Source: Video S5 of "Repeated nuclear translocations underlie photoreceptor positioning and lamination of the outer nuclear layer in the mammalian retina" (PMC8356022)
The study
The authors film photoreceptors in living retinae explanted from young mice, track the position of their nuclei along the apico-basal (radial) axis, and use drugs and gene knockdown to ask what controls nuclear position and how this relates to layering of the retina.

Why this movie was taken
It is part of the basic description of untreated rods. The retina is from a postnatal day 3 Nrl.GFP+/+ mouse, in which post-mitotic rods express GFP. One rod was manually segmented and is coloured green; the rest of the GFP signal is grayscale. A red dot marks its nucleus, which fills most of the cell body. Rods at this age are spindle-shaped, with an apical process anchored at the retinal limit; basal processes are often too thin or faint to see. Single narrow panel; two-photon imaging, one frame every 10 min; printed clock (hh:mm) runs from 00:00 to 12:10. Scale bar 10 µm. The caption does not state the orientation; another movie in the paper has apical at the top.

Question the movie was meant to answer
Does the position of a rod nucleus along the apico-basal axis change over about 12 h, and if so in which directions and how fast?

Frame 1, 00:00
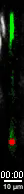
This is a single newborn rod in the postnatal day 3 mouse retina, followed by the GFP that post-mitotic rods make from the Nrl promoter. Rods arise from progenitors that divide at the apical surface. At this age the retina is still producing rods, and the rod layer is not yet fully separated from the inner neurons. A young rod stays anchored to the apical limit by a slender process, while its nucleus, which nearly fills the cell body, can lie at different depths along the radial axis. The cell must eventually settle that nucleus in the outer nuclear layer. The experiment asks whether an untreated rod shifts its nucleus over 12 h, which way, and how fast.

The rod now holds its nucleus very deep. Its thick, strongly GFP-filled apical process (apical inferred from this shape) ends roughly 70 µm from the marked nucleus, by the scale bar. Between them the GFP breaks into faint specks, probably a continuous process too thin to resolve. The soma tapers apically toward it, and no clear basal process shows. Other GFP-positive rod profiles lie beside the apical process. One frame cannot tell whether this nucleus is descending, resting or about to return.

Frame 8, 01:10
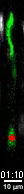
The rod nucleus makes two small apical excursions in its first hour and returns from only the first. It rises about 3 µm at 00:30 and is back at its starting depth by 00:40; otherwise it stays within about 1 µm until 01:00. By 01:10 it steps roughly 2.5 µm apically again, leaving it about 2 µm above where it began. The soma rises and falls with it, so the whole cell body moves, not just the nucleus inside it. A faint, deep GFP-positive profile beside the soma shifts the same way in these steps, by 1 to 3 µm. Local displacement of the deeper tissue therefore explains them at least as well as transport of this nucleus.

The apical end holds its level within about 1 µm, as expected if it is anchored at the retinal limit. GFP now traces a thin strand much further toward the soma, clearest at 00:20, supporting a single continuous process. The apical segment bends and its thick part changes length, most clearly after 00:40, without matching nuclear movement. Crowding by adjacent cells or redistribution of cytoplasm could do this. However, around 00:40 to 00:50 the strand emerges slightly beside the thick segment's end, so part of that thickness may belong to an overlapping rod.

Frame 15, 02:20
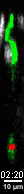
The rod nucleus reverses and moves basally, away from its apical anchor. It holds its depth for about half an hour, sinks about 1.5 µm between 01:40 and 02:00, drops nearly 3 µm by 02:10, then pauses. The total is close to 5 µm, so it now lies about 3 µm deeper than at the start, and the earlier apical step was not the beginning of a sustained return. Both edges of the soma descend with it, so the cell body again travels as a unit. The apical end shifts by only about 1 µm, so the whole depth of tissue is not drifting. However, a faint GFP-positive profile at intermediate depth sinks about 11 µm from 01:20, including nearly 3 µm in the same step by 02:10. Deeper tissue is therefore moving locally, which favours displacement by neighbours, although motors pulling on the nucleus remain possible.

A GFP-positive profile, probably another rod's cell body, becomes prominent against the apical process from 01:40. By 02:10 to 02:20 the process appears kinked and as thick as a rod cell body beside it. GFP from an adjoining rod has probably been included in the segmentation, although crowding could also bend the process.

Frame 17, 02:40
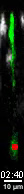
The rod nucleus makes a brief excursion of about 5 µm apically by 02:30, then returns to its 02:20 depth by 02:40, with no net gain. That is at least 0.5 µm/min each way, the fastest motion so far. Both soma edges move with it while the apical end barely shifts. A faint GFP-positive profile at intermediate depth makes the same excursion, rising about 6 to 7 µm and then falling about 4 µm, whereas rods near the apical side stay level. Deeper cells therefore move together, which points to passive displacement of the deeper tissue, or a brief shift of the deep image planes, more than to transport acting on this nucleus.

The apical process straightens, and its thin strand reaches about 40 µm from the apical end, supporting one long, slender connection. By 02:30 GFP-positive bodies flank only a thin strand where the process had looked thick, so that thickness probably belonged to an adjoining rod.

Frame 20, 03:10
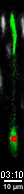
The rod moves its nucleus apically again after a small dip. The nucleus sinks about 1 µm by 02:50, recovers that by 03:00, then steps roughly 4 µm by 03:10. The apical end dips about 1 µm basally by 03:00 and recovers, so the last step is nearer 3 µm relative to the anchor (0.3 µm/min). The nucleus now lies 1 to 2 µm above its starting depth, close to the levels reached at 01:10 and 02:30, so this rod is still oscillating rather than clearly returning. The soma rises with its nucleus.

Neighbours give mixed evidence on shared displacement. The GFP-positive rod beside the apical process shifts about 3 µm apically by 03:00, before the nucleus's largest step. One deeper profile rises about 3 µm in that same step, while another at intermediate depth does not follow. Local displacement could therefore contribute, and motor-driven movement remains possible.

Faint GFP now bridges most of the gap to the soma, strengthening the case for a continuous process. A small swelling on it drifts basally until 03:00 and then disappears, while the bright apical segment narrows and lengthens by 03:10, possibly as cytoplasm redistributes.

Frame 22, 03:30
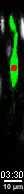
The rod now carries its nucleus rapidly back toward its apical anchor: about 15 µm by 03:20 and another 24 µm by 03:30, or roughly 1.5 then 2.4 µm/min. The 03:10 step, which I read as oscillation, may have been the start of this return. The whole cell body travels, since the deep site empties and the soma reaches an intermediate depth before lying about 29 µm from the apical end.

GFP-positive neighbours move by only 1 to 3 µm and the apical end shifts no more than about 1 µm, so bulk tissue displacement cannot explain this. Active transport by microtubule motors, actomyosin pushing from behind, or recoil of a stretched process remain possible; the frames cannot choose.

The apical process shortens and kinks, consistent with slack as the soma approaches. A faint strand trails basally, probably a basal process drawn out or left behind. The soma looks much brighter, more likely from its position in the imaging volume than from new GFP within 20 min.

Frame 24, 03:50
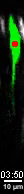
The rod keeps carrying its nucleus apically, but more slowly: about 5 µm by 03:40, then 8 µm by 03:50 (0.5 and 0.8 µm/min, against 2.4 at the peak). The nucleus now lies roughly 16 µm from the apical end, among other GFP-positive rods, having risen about 55 µm since 03:00. The apical end stays level, so the cell is shortening the distance to a fixed anchor.

The apical process merges into a broad, tapering soma, probably as cytoplasm gathers ahead of the nucleus, though GFP from the adjoining rod may add to its width. Earlier bending suggested slack, yet the ascent continued, which weakens simple recoil of a stretched process. Motor pulling or actomyosin pushing still fit.

The trailing strand is now clearly continuous with the soma. Its visible basal end holds about the same depth while the soma rises, so it roughly doubles in length to nearly 28 µm, supporting a basal process left behind as the cell body ascends.

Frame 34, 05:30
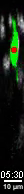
The rod has stopped its ascent and now parks its nucleus among the other GFP-positive rods near the apical side. From 03:50 to 05:10 the nucleus only wavers by about 1.5 µm, then sinks nearly 3 µm by 05:30, to about 18 µm from the apical end. That late dip resembles its earlier small oscillations and gives back little of the 55 µm climb, so whatever drove the fast run has disengaged or is now balanced, perhaps by crowding from neighbours.

The soma slims into a spindle, with a distinct apical process again by 05:30. Cytoplasm gathered during the ascent may be redistributing, although less GFP from adjoining rods in the segmentation would look similar.

The trailing strand looks beaded at 04:10, fades, and by 05:00 is visible for only about 9 µm below the soma, against 28 µm before. This suggests the basal process retracted, or thinned below detection. Other faint GFP-positive profiles still lie deep, so rods are not all returning together.

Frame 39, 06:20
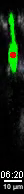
The rod holds its nucleus near the apical side, then begins to slip basally. The nucleus first recovers about 2 µm by 05:50, cancelling most of the dip at 05:30, and rests until 06:00. It then sinks about 1 µm by 06:10 and 4 µm by 06:20 (0.4 µm/min), ending nearly 3 µm deeper than at 05:30. Both ends of the soma drop in the last step, so the cell body moves as a unit. This could start a basal run or be another oscillation; it is slower than the fast ascent.

Other rods are moving too. The deep GFP-positive profile rises about 5 µm by 06:00, and a close neighbour just basal to the soma rises about 7 µm by 06:10, while this nucleus stays put. The close neighbour then sinks about 3 µm in the same step as this rod, and the deep profile by 1 to 2 µm, while apical rods stay level. Rods arriving from below and local crowding could therefore be displacing the soma.

The apical process straightens and narrows above the soma, consistent with slack being taken up. Its apparent 4 µm apical extension at 06:00 is probably an adjoining rod included in the segmentation, as a second profile lies beside it at 06:10.

The basal strand shortens sharply by 05:40 and is gone by 06:20, through retraction or thinning.

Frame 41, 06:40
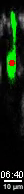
The rod keeps carrying its nucleus basally, so the slip that began after 06:00 now looks like a sustained descent rather than another small oscillation. The nucleus sinks nearly 2 µm by 06:30 and almost 3 µm more by 06:40 (about 0.2, then 0.3 µm/min), bringing the total since 06:00 to nearly 10 µm. It is several times slower than the peak apical run. The soma's apical and basal edges both descend while the apical end stays nearly level, so the cell body again travels away from a fixed anchor.

The apical process lengthens and thins just above the soma, consistent with cytoplasm being drawn out behind the descending nucleus. Apical GFP-positive neighbours hold their level, and the deep profile extends apically, opposite to this rod, which argues against tissue drift. A faint neighbour beside the soma may also sink, so displacement by crowding still competes with slow motor transport. No distinct basal process is visible leading the descent.

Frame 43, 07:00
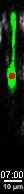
The rod continues its basal descent at an almost steady pace. Its nucleus sinks about 4 µm by 06:50 and 3.5 µm more by 07:00 (0.3 to 0.4 µm/min). It has now dropped about 17 µm since 06:00 and lies roughly 36 µm from an apical end that shifts only about 1 µm. Every step since 06:00 has been basal, which makes this a sustained run and unlike the earlier out-and-back jostling, yet it remains about six times slower than the peak ascent. That asymmetry suggests different drives: probably active transport upward and slower displacement downward as other nuclei crowd the apical side. In zebrafish retinal progenitors, slow basal drift of nuclei has been attributed to such apical crowding (PMC7538155), although rods are post-mitotic and may differ. Slow motor transport could still look similar.

The apical process lengthens by roughly 7 µm and thins above the soma, so the cell stretches while staying anchored. A short, faint taper leads the soma basally, possibly the base of a basal process. The deep GFP-positive profile loses the apical extension I described, so that change was weak evidence against drift; the level apical neighbours are better evidence.

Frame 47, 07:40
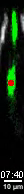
The rod's basal run loses its steadiness and nearly stalls. Its nucleus sinks about 2 µm by 07:10, drifts back about 1 µm by 07:30, then drops nearly 3 µm by 07:40, for a net 4 µm (0.1 µm/min) that leaves it about 40 µm from a level apical end. The soma descends with the first step, but its apical edge barely follows the last, so that shift may be the nucleus moving within the cell body, or marker uncertainty. The uneven pace fits displacement in a crowded tissue at least as well as continuous motor transport.

The apical process stays continuous until 07:20, then its middle thins until GFP nearly vanishes by 07:40, recalling the deep state at the start. The apical segment thickens and reaches further basally, possibly cytoplasm dividing between the two ends, although an adjoining rod could contribute.

A faint GFP trail now extends roughly 18 µm below the soma, favouring a thin basal process, newly extended or simply visible again.

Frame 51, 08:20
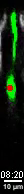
The rod resumes its basal descent, but slowly. Its nucleus holds its depth at 07:50, creeps down about 1.5 µm by 08:10, then steps about 1.5 µm by 08:20. The net 3 µm (under 0.1 µm/min) leaves it roughly 42 µm from a level apical end, still far above its original depth. This halting drift continues to fit weak displacement by neighbours better than sustained motor transport, though intermittent motors remain possible.

The soma's apical edge, which lagged the nucleus at 07:40, retreats 2 to 3 µm by 07:50 while the nucleus rests. The cell body may therefore settle around a nucleus that moved first, and it becomes more compact.

From 08:00 the apical process shows a narrow extension that reaches about 9 µm further basally by 08:20, with faint GFP nearly bridging to the soma. The gap at 07:40 was therefore thinning, not a break. A basal strand is clearest at 08:00 to 08:10, supporting a thin process, then largely fades by 08:20, through retraction or loss of detection.

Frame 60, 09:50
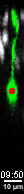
The rod's basal descent fades into a plateau. Its nucleus creeps about 3 µm deeper by 09:00 (roughly 0.1 µm/min), rises about 2 µm by 09:20, then holds within 1 µm. The net gain is under 2 µm over 90 min, leaving it about 45 µm from the apical end. The soma follows each shift, so the whole cell body moves. Basal drive has probably weakened or is now balanced, perhaps by packing around the soma or tension in the process. A bright GFP-positive neighbour's basal tip also seems lowest at 09:00 before retreating, weakly favouring shared local displacement.

From 08:40 a slender apical process reaches the soma, confirming that the earlier gap was only thinning. By 09:50 the process narrows and kinks below its thick apical segment while another rod profile brightens nearby. Crowding could bend it, but that profile may simply have moved into view. No long basal process is resolved, only a short, faint taper.

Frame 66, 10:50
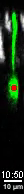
The rod stays on its plateau, with no directed run in either direction. Its nucleus jitters by roughly 0.5 to 1.5 µm per step, mostly alternating apical and basal, and ends only about 1.5 µm above its 09:50 depth. The apical end settles 1 to 2 µm basally, so the nucleus now lies about 42 µm from it. The soma broadly shares these shifts, and a bright GFP-positive neighbour's basal tip wavers by a similar amount, roughly in step. This suggests slight local tissue motion or residual registration error rather than transport acting on this nucleus. Forces on the soma therefore appear roughly balanced, though still well below the apical rods.

The apical process loses its kink by 10:00, just as the bright profile beside it disappears. That timing supports local crowding as the cause of the bend, without proving contact. By 10:50 the process is straight and its thick portion reaches much further basally, probably as cytoplasm spreads along it. No long basal process is resolved.

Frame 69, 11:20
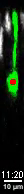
The rod leaves its plateau and begins to creep apically. Its nucleus rises about 1 µm in each of three successive steps, for a total near 3.5 µm (0.1 µm/min), and now lies about 39 to 40 µm from an almost level apical end. The steps share one direction, unlike the mostly alternating jitter before. Both soma edges rise too, so the cell body moves as a unit.

This ascent is some twenty times slower than the peak apical run, and it is not private to this rod. The basal tip of a bright GFP-positive neighbour also rises, by about 2 to 3 µm over the same three steps, while the tops of the apical rods stay within about 1 µm. Displacement or compression of the tissue between them therefore explains the creep at least as well as weak motor transport or tension in the process. It is poor evidence that this nucleus is being actively carried, so it does not overturn the contrast between fast ascent and slow descent.

The soma becomes somewhat broader and its faint basal taper shortens, possibly as cytoplasm gathers around the nucleus. The apical process stays continuous. The slow start at 03:10 preceded a fast run, but three small steps cannot predict another.

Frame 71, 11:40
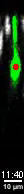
The rod turns its slow creep into a second apical run. Its nucleus rises about 1.5 µm by 11:30, then 6 to 7 µm by 11:40 (roughly 0.7 µm/min). The apical end and the top of a neighbouring rod shift basally by about 2 to 3 µm in that last step, so the apical tissue or field probably moved the opposite way. Relative to its anchor, the nucleus gains about 10 µm and now lies 28 µm away. Drift therefore cannot explain the ascent.

As at 03:10, small apical steps preceded acceleration. However, the bright neighbour's basal tip kept rising by about 1 µm per step while this rod sped away from that pace, so the creep was probably shared displacement and the run begins only by 11:40. A drive engaging or resistance giving way could mark that change. Motor pulling, actomyosin pushing from behind and release from crowding all still fit.

The whole cell body travels, and the soma tapers into a shortened but straight apical process. Its membrane and cytoplasm are probably being absorbed toward the soma, with little visible slack. A short, faint GFP taper trails basally, perhaps the root of a basal process.

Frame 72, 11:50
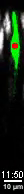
The rod continues its second apical run, returning its nucleus almost to the level where it parked after the first. The nucleus rises about 11.5 µm, but the apical end and a neighbouring rod's top also shift apically by 2 to 2.5 µm, undoing their earlier basal shift. Relative to its anchor, the nucleus gains about 9 µm (0.9 µm/min) and now lies about 19 µm away. The anchor-relative pace is therefore nearly constant over the last two steps, so the apparent acceleration is mostly field or tissue movement. It remains below the 2.4 µm/min peak of the first run.

The soma's apical side merges into a shorter, broader process, probably as cytoplasm gathers ahead of the nucleus. Basally, the cell draws into a point, with a faint GFP trail extending roughly 15 µm beyond. As after 03:30, this suggests a basal process stretched or left behind as the cell body ascends. Motor pulling or actomyosin pushing from behind would each fit.

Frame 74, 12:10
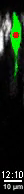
The rod completes its second apical run and parks its nucleus among the apical rods. The nucleus rises about 6.5 µm by 12:00 (roughly 0.7 µm/min), then stays within 1 µm, about 12 µm from an almost level apical end. This is its shallowest position of the movie, though ten minutes cannot show that it is final. Neighbouring rods stay broadly level, so this is movement against the anchor.

The apical process is now a short, broad cone merging with the soma, probably holding cytoplasm gathered ahead of the nucleus; little length remains for further ascent. The clearly visible part of the basal strand shortens by 12:00, and by 12:10 a thin, brighter strand tapers continuously from the soma, supporting a basal process. Fainter GFP outside the traced cell continues below it to almost the same depth as the trail at 11:50. The process may therefore be left behind as it was in the first run, with its far end too dim to trace, or that faint GFP may belong to another rod. Retraction is not established.

Over 12 h this untreated rod thus moves its nucleus both ways, with apical runs reaching faster speeds than the slow basal descent. Motor pulling and actomyosin pushing remain unresolved without perturbation.

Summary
A newborn rod stays tethered to the apical retinal limit by a slender process while its cell body carries the nucleus up and down. At 00:00 the nucleus lay about 71 µm from the apical end, and until 03:00 it only oscillated by a few micrometres, largely in step with other deep GFP-positive profiles. The rod then raised it about 55 µm by 03:50, shortening and bending its apical process while a thin basal strand trailed behind. The nucleus paused among other rods, descended mostly from 06:00 to 08:20, and hovered about 41–46 µm from the apical end until 10:50. A slow creep, shared by a neighbouring rod, gave way to a second ascent, most of it between 11:30 and 12:00, and the nucleus was about 12 µm from the apical end at 12:10. The anchor and neighbouring rods moved little during the two fast ascents, so tissue drift does not explain them. As the descent began, a close neighbour sank too, which fits displacement by crowding. Motor pulling and actomyosin pushing are possible drives for the ascents. Movement probably helps a rod reach the outer nuclear layer, but one rod cannot show that.

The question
Yes: this rod's nucleus changes position in both directions. Frames 00:00 to 03:30 show the first apical run, which peaked near 2.4 µm/min by 03:30. Frames 06:40 and 10:50 show the basal shift from about 28 to 41 µm below the apical end, at up to 0.4 µm/min during the sustained descent. Frame 12:10 shows the second return, at 0.7–1.0 µm/min relative to the anchor. Brief out-and-back steps reached 0.5 µm/min, but deep neighbours shared them. The answer is clear for this rod, but partial for rods generally. Ten-minute sampling can hide true peaks, and the step from faint deep soma to bright shallow soma relies on correct manual tracking, supported by the intermediate position at 03:20.

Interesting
1. Small nuclear shifts are often shared, but the fast ascents are not. Deep GFP-positive profiles follow the 02:30 excursion, and a neighbour rises during the 10:50–11:20 creep, whereas neighbours barely follow the runs after 03:10 and 11:30. Small steps may therefore reflect tissue displacement or shifting image planes. Confidence is moderate, because few neighbours are visible. Tracking all nuclei in the volume, relative to each other, could separate shared from private motion.

2. The soma tapers into a short, broad apical cone at 03:50 and 12:10, but is more compact below a thin process at 10:50. Cytoplasm may gather ahead of an ascending nucleus. Confidence is moderate, since adjoining rods may enter the segmentation. Sparse labelling with separate membrane, cytoplasmic and nuclear markers would resolve this.

3. A basal strand trails both ascents. Its visible end stayed deep during the first; during the second its traced part shortened, yet fainter GFP remained at nearly the earlier depth. The process may be held basally by surrounding tissue while the soma climbs. Confidence is low because the GFP is near detection and could belong to another rod. Brighter membrane labelling and laser cutting of the strand could show whether it resists or aids ascent.

